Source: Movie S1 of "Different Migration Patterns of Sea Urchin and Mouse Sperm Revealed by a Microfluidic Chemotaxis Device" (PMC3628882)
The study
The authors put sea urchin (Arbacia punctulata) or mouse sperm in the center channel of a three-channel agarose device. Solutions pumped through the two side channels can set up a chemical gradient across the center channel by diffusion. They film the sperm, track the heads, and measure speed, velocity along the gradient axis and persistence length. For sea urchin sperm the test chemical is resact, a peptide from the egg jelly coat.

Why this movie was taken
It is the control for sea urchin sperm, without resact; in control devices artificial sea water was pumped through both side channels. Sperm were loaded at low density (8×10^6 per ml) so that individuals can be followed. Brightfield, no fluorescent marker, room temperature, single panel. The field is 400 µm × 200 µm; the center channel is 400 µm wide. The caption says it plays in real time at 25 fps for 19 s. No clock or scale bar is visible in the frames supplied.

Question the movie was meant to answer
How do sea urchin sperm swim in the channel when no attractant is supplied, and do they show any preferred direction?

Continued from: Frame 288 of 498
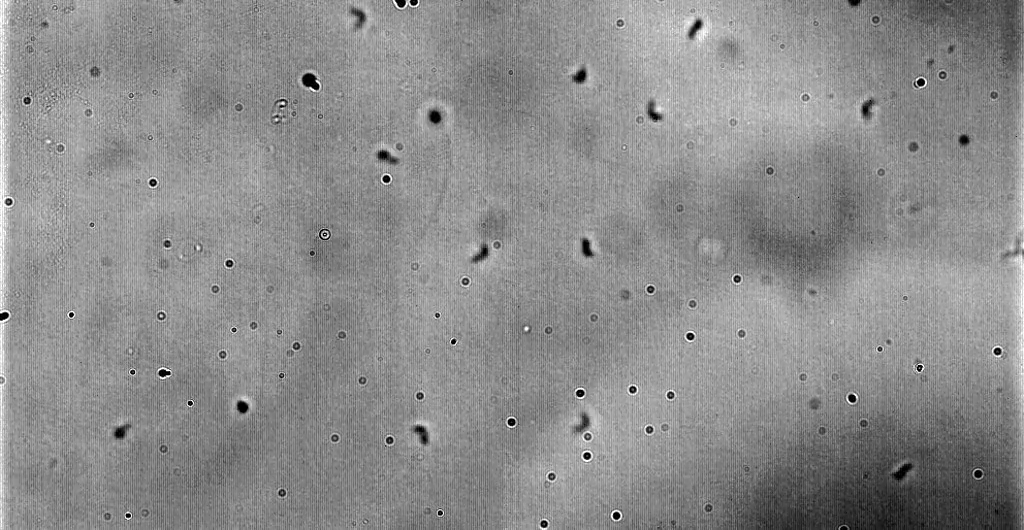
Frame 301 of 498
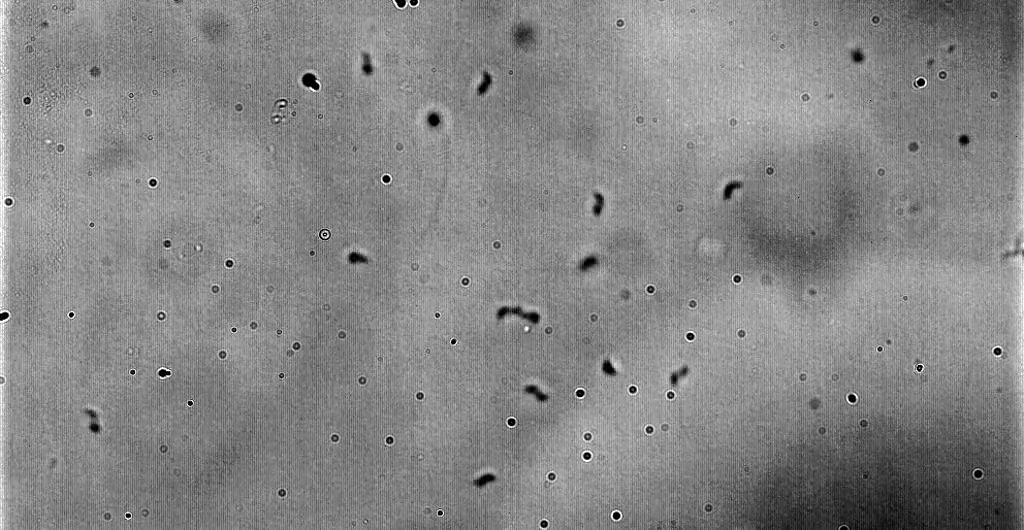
The sperm keep looping without resact, and one in the lower left half shows how repeatable the beat can be. It swims about a full clockwise turn, some 45-50 µm across, covering about 150 µm in 0.52 s (roughly 290 µm/s) yet ending only 11 µm from its start. It can be followed directly from the previous loop there, so its flagellar asymmetry stayed stable over at least two turns.

Near mid-channel, a blurred swimmer shifts about 40 µm and sharpens into focus, again replenishing this plane from depth. Two others pass oppositely about 14 µm apart and keep curving clockwise. One then converges with a third until their images merge; contact or overlap at slightly different depths could explain this.

The compact, non-circling cell still creeps at 2-3 µm/s, its thread 35-40 µm long and still unbeating, as expected for an immotile sperm. Swimmers remain nearly evenly split, giving no sign of attraction.

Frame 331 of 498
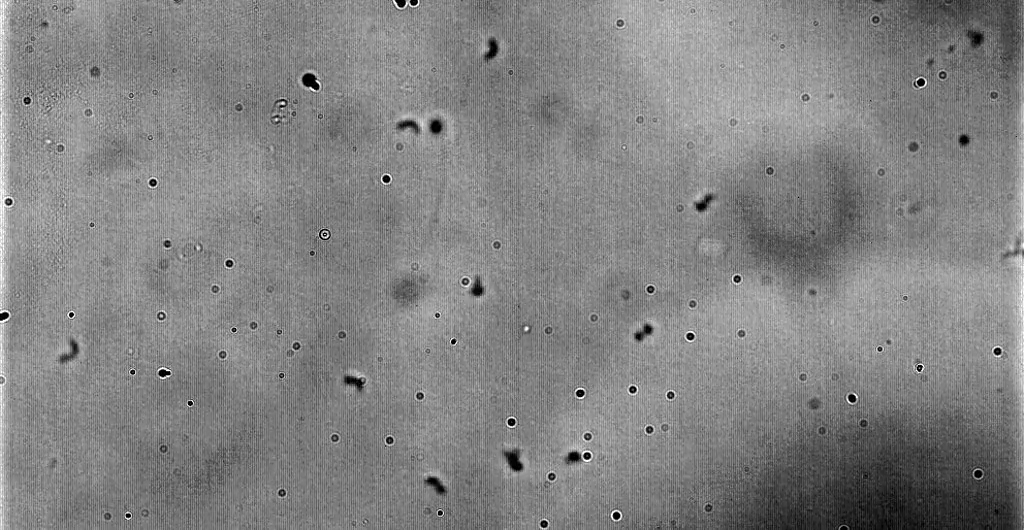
One sperm near the left edge gives the strongest evidence yet for a stable motor. It stays mostly apart from its neighbours, so its identity is secure, and it makes about two clockwise turns in 1.2 s, each roughly 50 µm across. It swims at about 290 µm/s yet ends only some 29 µm from its start. It is the looper of the last two intervals, so its flagellar asymmetry persists over about four turns without resact.

The two sperm whose images had merged near mid-channel separate within 0.2 s, apparently in opposite directions, so they did not bind. Another sperm above mid-channel breaks the usual handedness: it makes about one full counterclockwise turn, roughly 55 µm across, in half a second, and blurs out as it goes. It was probably leaving this plane, so tight counterclockwise turning again accompanies a change of depth.

The compact, non-circling cell creeps on at 2-3 µm/s with its thread still attached and unbeating, supporting an immotile sperm. Swimmers passing 10-13 µm away do not visibly displace it, suggesting the earlier push was short-range. About six swimmers on the left, four on the right and one near the midline again show no clear preference.

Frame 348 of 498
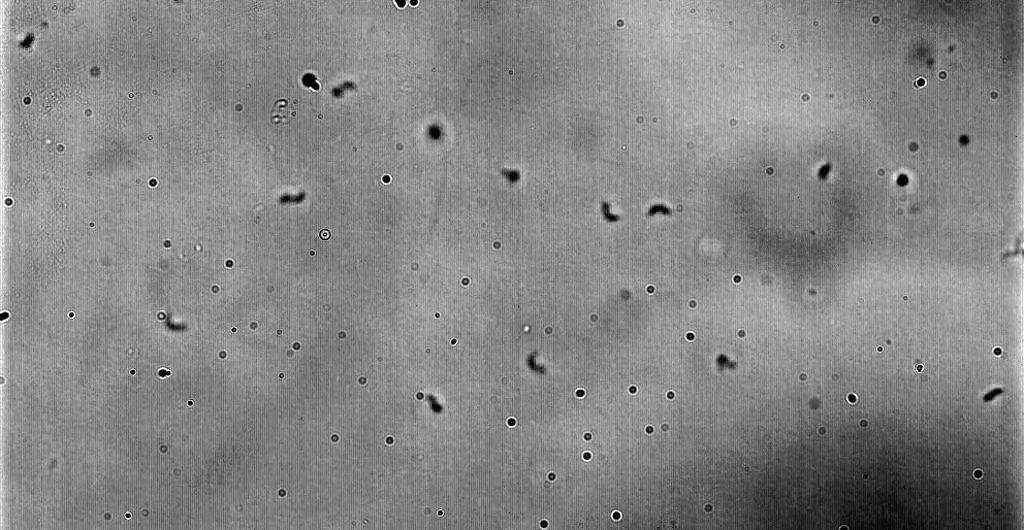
The sperm keep looping without resact, and one right-half cell shows that speed can vary as well as curvature. It swims roughly two-thirds of a clockwise turn, about 40 µm across, at only some 125 µm/s, half the usual pace. This qualifies earlier notes that speed is nearly uniform: a slower beat or more surface drag could explain it, but the flagellum is unresolved.

The left-edge sperm completes roughly another 1.3 turns at about 290 µm/s, again around a 50 µm loop. Its beat asymmetry has thus held for more than five turns, or about 3 s, since it became easy to follow.

In the upper right, a blurred swimmer reaches this plane and stops, because a compact cell there then shifts only about 2-3 µm in 0.24 s. No still flagellum is visible beside it, so it may have been captured at the surface or have arrested with its flagellum pointing out of the plane. The immotile sperm still creeps at about 3 µm/s.

Others enter from the right edge, leaving about five swimmers left, six right and two near the midline. Local looping and turnover again explain this without attraction.

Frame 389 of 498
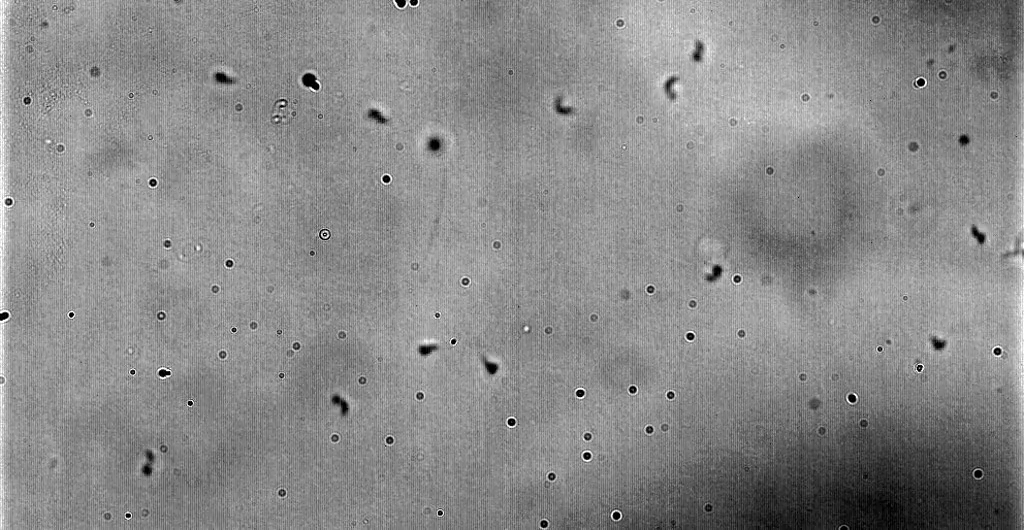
The sperm keep looping without resact, and the slow right-half cell proves to be a genuinely slow swimmer. It can be followed from the previous interval almost without a break and makes about two tight clockwise turns, roughly 40 µm across, at some 140-150 µm/s. Its last turn ends only about 5 µm from its start. A slower beat or surface drag would fit, and the low speed is a lasting state, not a momentary stumble.

The cell stalled in the upper right is gone from its spot within 0.28 s, so its stop was brief. Near mid-channel, two sperm travel close together, about 13 µm apart, then appear to separate to roughly 49 µm within 0.28 s, again without lasting coupling.

The immotile sperm creeps on at about 3 µm/s, its thread still unbeating, even as a swimmer passes about 10 µm from its head. That again suggests any push is short-range. Swimmers end about six per half, with no evident attraction.

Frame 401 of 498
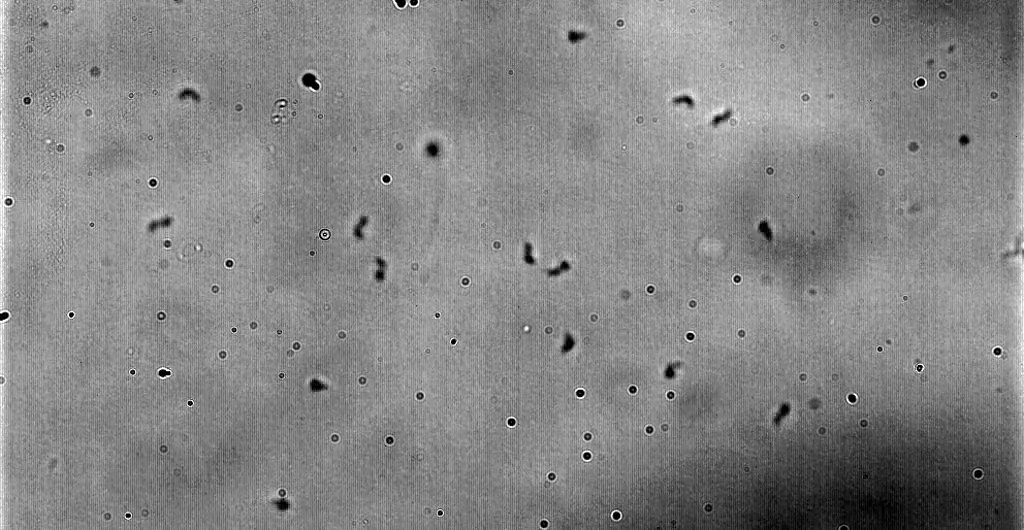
The sperm keep looping without resact, and two now swim alongside each other, offering the best test yet of flagellar coupling. Near mid-channel they stay 10-15 µm apart for about 0.32 s on clockwise arcs, yet one, at about 250 µm/s, overtakes the other at about 215 µm/s. Similar curvature and chance alignment explain this better than locked beating, though weak fluid coupling remains possible.

The slow right-half swimmer probably persists: one cell covers about 65 µm of a tight clockwise arc at 130 µm/s, while a neighbour runs gently S-shaped along the channel at about 300 µm/s. A lower speed thus seems a lasting property of that cell.

Another swimmer's image briefly merges with the immotile sperm, which shifts only about 2.5 µm, still along its drift. The swimmer probably passed at another depth, so lateral distance alone does not predict a push.

About six swimmers lie left, five right and four near the midline, with no evident attraction.

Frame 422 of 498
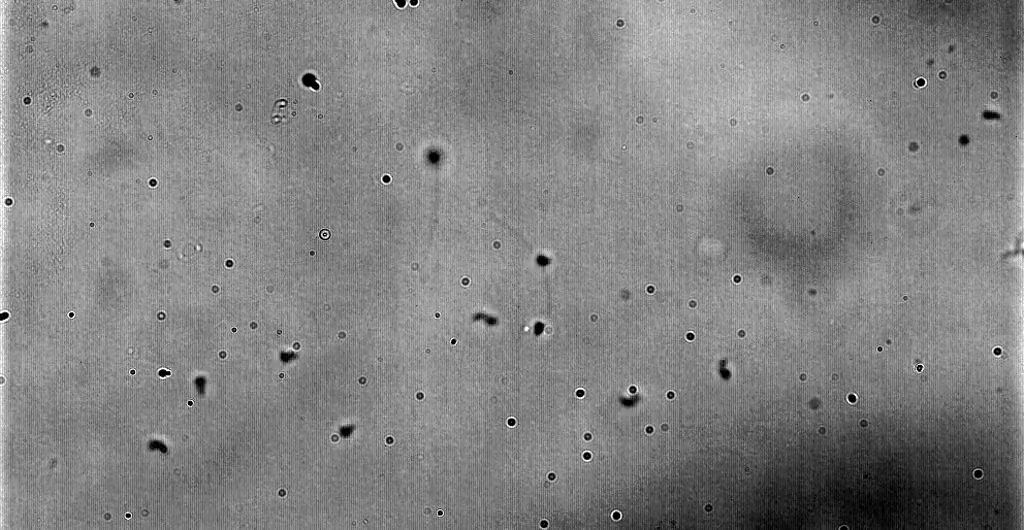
One of the two sperm that swam alongside each other suddenly arrests. Near the midline it goes from about 250 µm/s to almost no movement within roughly 0.1 s, then stays within about 2-3 µm for 0.7 s while its flagellum stands out as a smooth curved thread some 45 µm long. So abrupt a stop, with the whole flagellum held in one gentle bend, fits a switch in the axoneme better than gradual exhaustion.

Another, in the lower left half, halts for about 0.4 s with a nearly straight still thread, then loses it as it moves off, reaching about 200 µm/s or more. Dynein-driven bending thus paused and restarted, as in the earlier arrests. Sticking may still contribute, and a spontaneous calcium rise without resact is possible but unmeasured.

Another sperm slows sharply over the midline cell's flagellum, perhaps touching it. The remaining swimmers, about five left and three right, still circle without evident attraction.

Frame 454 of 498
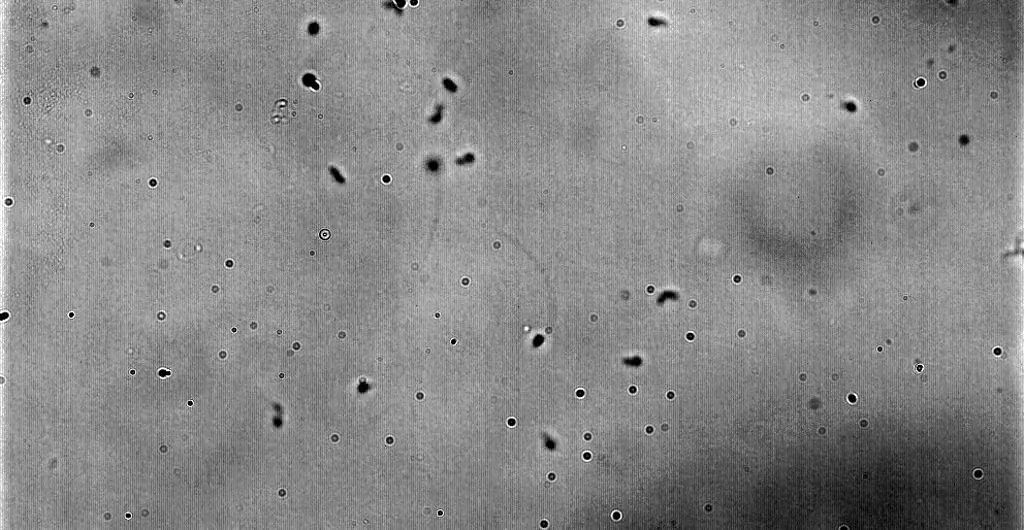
The sperm stopped near the midline stays quiescent for another 1.3 s, about 2 s in all. Its flagellum remains a smooth, curved thread roughly 50 µm long, and head and thread shift together by about 5 µm in the same direction as the immotile sperm drifts. A cell carried along like this is not firmly stuck, so arrested bending explains its stall better than surface adhesion. Whether calcium caused the arrest, or the motor failed, is unknown, and no restart is visible.

The sperm that had slowed over this flagellum leaves within 0.2 s, and another later crosses it, so contact did not trap them. Three others come within about 8-15 µm in the left half, then disperse within 0.2 s. A swimmer passes about 7 µm from the immotile sperm without an obvious sideways push, so proximity alone does not predict one.

A blurred body sharpens almost in place, probably arriving from depth. About seven swimmers on the left and five on the right show no clear preference.

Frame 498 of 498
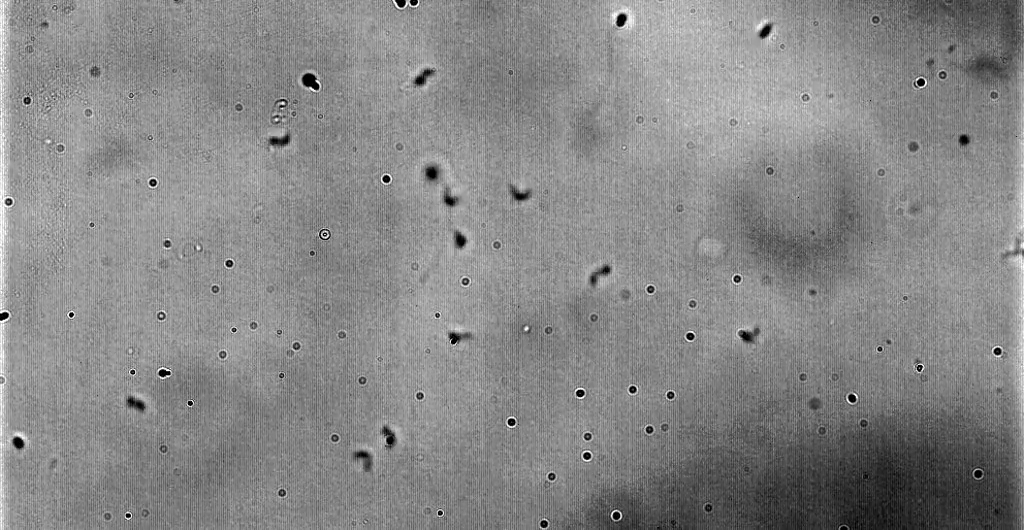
The quiescent sperm near the midline restarts, and does so abruptly. It holds its smooth, curved flagellum for most of the interval, about 3.6 s in all, carried along at about 3 µm/s. Then, within one frame, the thread is lost and the head is already some 9 µm away; it swims on toward the left half at over 200 µm/s. Beating therefore returned to near full strength within about 0.04 s, which argues against the motor failure I had left open. Calcium-linked arrest remains a guess.

Arrest is common here: a left-half sperm stops for about 0.9 s, another near mid-channel for 0.3 s and one in the upper right for 0.2 s, each with a visible still flagellum, before leaving. A fourth, near the upper edge, is arrested at the end. Stop-and-go thus needs no resact. The immotile sperm still drifts, unmoved as a swimmer touches its image.

The movie ends with about nine swimmers left, four right and one near the midline. Because earlier splits kept reversing, no lasting preference is evident by eye; tracked velocities would have to confirm that.

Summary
Each Arbacia sperm is a DNA-carrying head driven by one flagellum. Dynein-powered, asymmetric beating probably bends its path into circles near a surface. By 0.7 s, sperm already followed clockwise arcs, and they kept looping to the end (19.9 s at 25 fps). Most swam at about 245-290 µm/s, a few at half that, and loops were usually 45-145 µm across, so fast swimming gave little net travel. A left-edge sperm held a loop of roughly 45-50 µm for about 15 turns (6.8-14.9 s), showing stable beat asymmetry. Sperm entered and left through the field edges and from other depths. Close passes gave no lasting pairing.

Throughout the movie, some sperm stopped and then swam off again. In about a dozen stops, lasting 0.2-3.6 s, the flagellum appeared as a still thread, so beating itself had arrested. In the longest, the cell stopped within about 0.1 s and restarted within one frame. A few other pauses showed no still flagellum and may be surface trapping. An immotile sperm, its flagellum always still, drifted throughout at about 3 µm/s across the gradient axis, revealing weak residual flow.

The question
Without added attractant, these sperm swim fast in mostly clockwise loops, with occasional straighter runs and flagellar arrests. The movie answers this part clearly: frames 1-45 show the first loops, and 171-372 show repeated turns by one cell.

It answers the direction part only partly. I saw no consistent heading along the gradient axis. Swimmers were somewhat more often in the left half (about 58% of positions), but the balance changed and reversed between about 10 and 15 s. Their average velocity along the gradient axis was only about 13 µm/s leftward, 5% of swimming speed and barely distinguishable from zero. Looping cells stay local, so neither figure comes from many independent cells. The same measure in the 10 nM resact movie showed no clear shift either, so one short clip is too insensitive to exclude a weak bias, and this control alone cannot show how resact changes swimming.

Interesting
1. Flagellar arrest without resact (from frame 72 onward; longest frames 404-494). The still flagellum drifted with its head in the longest case, so firm sticking is unlikely. Spontaneous calcium entry could cause it: in another sea urchin, about a tenth of unstimulated sperm show a spontaneous calcium rise [PMC7093112]. I am confident of the arrests and restarts; calcium is a guess. Test with high-speed flagellar imaging, a calcium dye, and low-calcium sea water.

2. Individual swimming styles. One sperm kept its loop size for about 15 turns, possibly since the start of the movie, while a slow swimmer held about 120-150 µm/s from about frame 301 to the end. Cells may differ stably in beat asymmetry or energy supply. I am confident of the stable loop and fairly confident of the slow cell's identity. Test by long single-cell tracking with beat frequency and mitochondrial potential measured.

3. Handedness and depth. About four-fifths of longer tracks turned clockwise. Sharp cells that turned counterclockwise did so on broad arcs, whereas a tight counterclockwise loop belonged to a cell that blurred out as it turned (frames 316-329), and another counterclockwise cell was defocused (frames 93-103). Opposite surfaces or helical swimming away from the surface could reverse apparent handedness. I am confident of the pattern, unsure of its cause. Test with three-dimensional tracking at both surfaces.

